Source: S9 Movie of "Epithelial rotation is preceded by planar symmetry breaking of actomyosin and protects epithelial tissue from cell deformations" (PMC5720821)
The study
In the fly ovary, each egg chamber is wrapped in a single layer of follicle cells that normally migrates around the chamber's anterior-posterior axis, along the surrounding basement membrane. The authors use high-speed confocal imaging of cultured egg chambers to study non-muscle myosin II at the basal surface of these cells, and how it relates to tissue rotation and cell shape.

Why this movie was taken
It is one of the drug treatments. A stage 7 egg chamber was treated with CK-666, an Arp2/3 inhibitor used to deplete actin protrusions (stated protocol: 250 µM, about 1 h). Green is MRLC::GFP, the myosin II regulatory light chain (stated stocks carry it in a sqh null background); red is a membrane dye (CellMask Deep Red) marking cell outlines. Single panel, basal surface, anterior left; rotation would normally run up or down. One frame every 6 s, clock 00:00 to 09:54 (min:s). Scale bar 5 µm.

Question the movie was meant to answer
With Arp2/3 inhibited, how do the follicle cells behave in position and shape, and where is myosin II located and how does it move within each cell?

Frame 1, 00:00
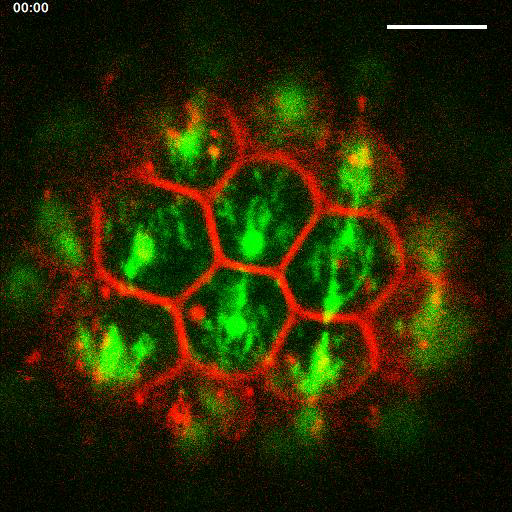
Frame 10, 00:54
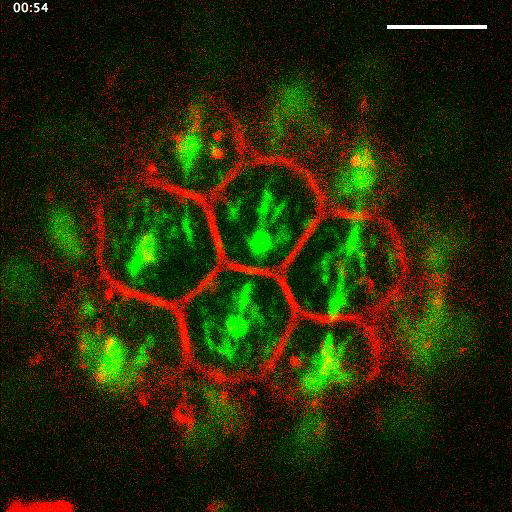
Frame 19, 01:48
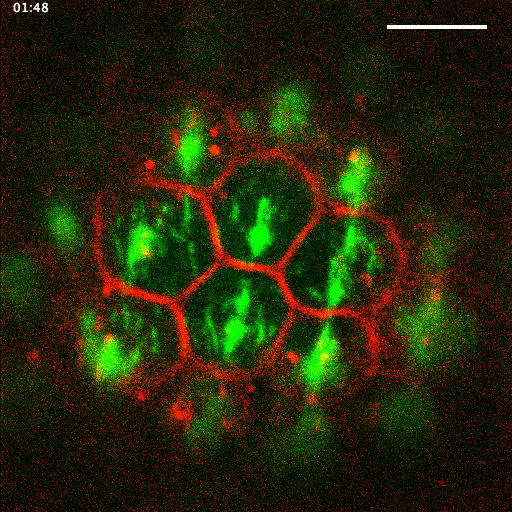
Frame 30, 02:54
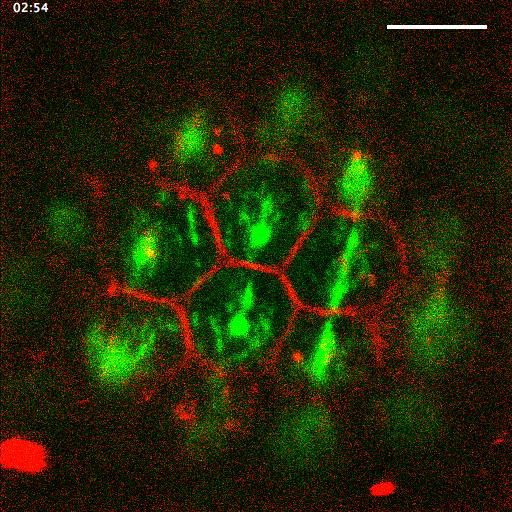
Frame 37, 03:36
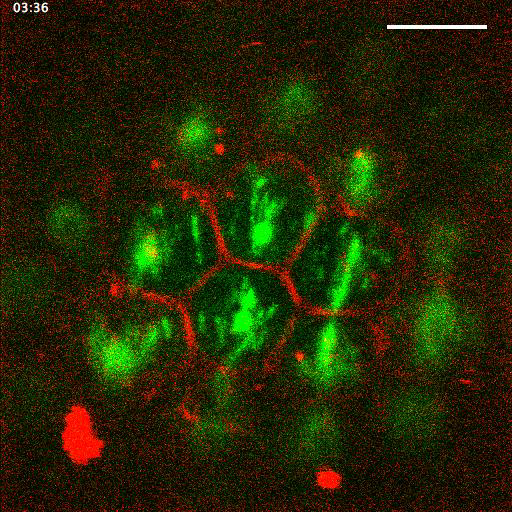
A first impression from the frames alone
A dense medial cluster crosses from one end of a stationary cell toward the other. Seen: the cluster starts near the border shared with the lower central cell, creeps, speeds up after about 07:00, merges with a fan of strands and ends in the opposite half, while cell vertices move much less. Known: in rotating chambers of this study the dense mass sits near the lagging end. Inference: with migration lost, one cell's front-rear myosin polarity may spontaneously reverse. Alternatively, contraction on strands anchored at the far end hauls the cluster across without any polarity meaning. Neighbouring clusters do not follow.

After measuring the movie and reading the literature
A myosin clump drifts to a cell's middle
In one follicle cell of a fly egg chamber stalled by an Arp2/3 inhibitor, a bright myosin clump slides about 1.75 µm from the cell's lower quarter to just past its middle, faster near the end; whether strands pull it there is untested, and nothing shows the cell swapping front and rear.

The tests that would settle the cause, photoconverted myosin, an adhesion marker or strand cutting, cannot be run on this movie, and one supporting test failed. What follows concerns one cell in one egg chamber.

What is seen. The dense myosin clump in the upper central cell moves 1.75 µm upward relative to the cell's lower border in about 9.5 minutes, at 0.10-0.12 µm/min until 07:00 and then 0.43 µm/min. Tracking error is about 0.02 µm and 8 of 9 one-minute steps are upward. Cell borders barely shift in the aligned frame and most of the motion precedes the late sideways jump, so drift and focus do not explain it.

What was overstated. The clump goes from 25% to 59% of cell length, ending 0.26 µm past the middle. It does not cross the cell. It is not wholly alone: of six other clumps, four do not rise, one rod-shaped signal shifts modestly, and the lower-right clump climbs 1.98 µm, ending close to a border. So only one of seven clumps is seen moving to the middle.

Why it moves is untested. Small spots above the clump flow toward it early (0.22 µm/min, 33 tracks) and stop when it speeds up (-0.03, 8 tracks; p=0.012, weakening to 0.053 when spots near the clump are left out). The change is absent in three other cells. The matching change below the clump is not significant (p=0.11-0.97). This suits a contraction centre pulled along its strands, at about even odds, but wandering and biased turnover remain. Clumps are immobile in Latrunculin A, 5 of 5, which shows only that actin is needed. Whether dots drift in rotating control cells could not be resolved: two methods disagree.

Polarity reversal is not supported: no marker, no arrival at the opposite end, and no significant flow reversal below the clump.

In print. The movie's own legend says that large dots and movement centres lie toward the cell centre under CK-666. The paper plots only roundness and rotation speed for this drug; no other figure includes it. The nearest result is a later study in the same cells and drug: myosin concentrates in the centre and fibres then often contract from both ends. Contraction centres moving between middle and edge are known in droplets. What remains new is one clump's path and speed, a small addition.

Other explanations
1. Wandering of a mobile clump, about 20%. For: LC steps of up to 0.39 µm per minute both ways with little net motion; the cell was picked because it moved; LR moves to a border. Against: 8 of 9 UC steps are upward and they grow late.

2. Biased turnover (new myosin added at the upper edge, old lost below), about 17%. For: nothing here separates it from transport. Against, weakly: the core stays compact and bright, with a stable share of signal.

3. Spontaneous front-rear reversal, about 8%. For: downward inflow above UC fades late. Against: the core ends 0.26 µm past mid-cell, not at the other end; no polarity marker; late flow reversal below the core is not significant. A longer recording could still show it.

4. Drift, focus or display, about 5%. Against: motion is relative to the cell's own border, opposite borders hold, 4 of 6 other clumps do not rise, and most of the shift precedes the frame 95-100 jump.

5. Residual tissue sliding over a matrix-anchored clump. Against: borders drift up in raw coordinates, so an anchored clump would appear to move down.

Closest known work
Nearest: PMC8610420 (eLife 2021, DAAM and treadmilling stress fibres; opened). Same cells and drug (1.5 mM). As migration stops, adhesions gather at fibre ends and 'myosin becomes concentrated in the center'; individual fibres then often contract from both ends and disappear. Left as new: the path and speed of one dense clump in one cell.

PMC5720821 (source; opened): same movie; legend states the central position. No trajectory or strand analysis.

PMC7173961 (eLife 2020; opened): contraction centres in Xenopus extract droplets take centred or polar positions and move between them. Same physical class, different system.

PMC9576270 (opened by keyword): CK-666 epithelia are non-migratory and almost non-protrusive; no clump movement in passages read.

PMC12424739 and PMC7263567: opened by keyword; no matching result returned.

PMC7295813: abstract only, tug-of-war positioning in droplets.

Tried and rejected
A fixed-window tracker mixed strands with the core and included tissue drift; replaced by a thresholded core in border-aligned frames. Counting track segments inflated the numbers; the whole-track permutation test kept the change above the core, only borderline with the wider exclusion, and dropped the change below it. The S3 control gave conflicting results by two methods, so no claim rests on it. Window correlation below the LR core is uninformative because that cell is out of focus. Focus, drift and repeated frames were checked and rejected as causes. Searches for myosin polarity reversal in stalled follicle cells returned none.

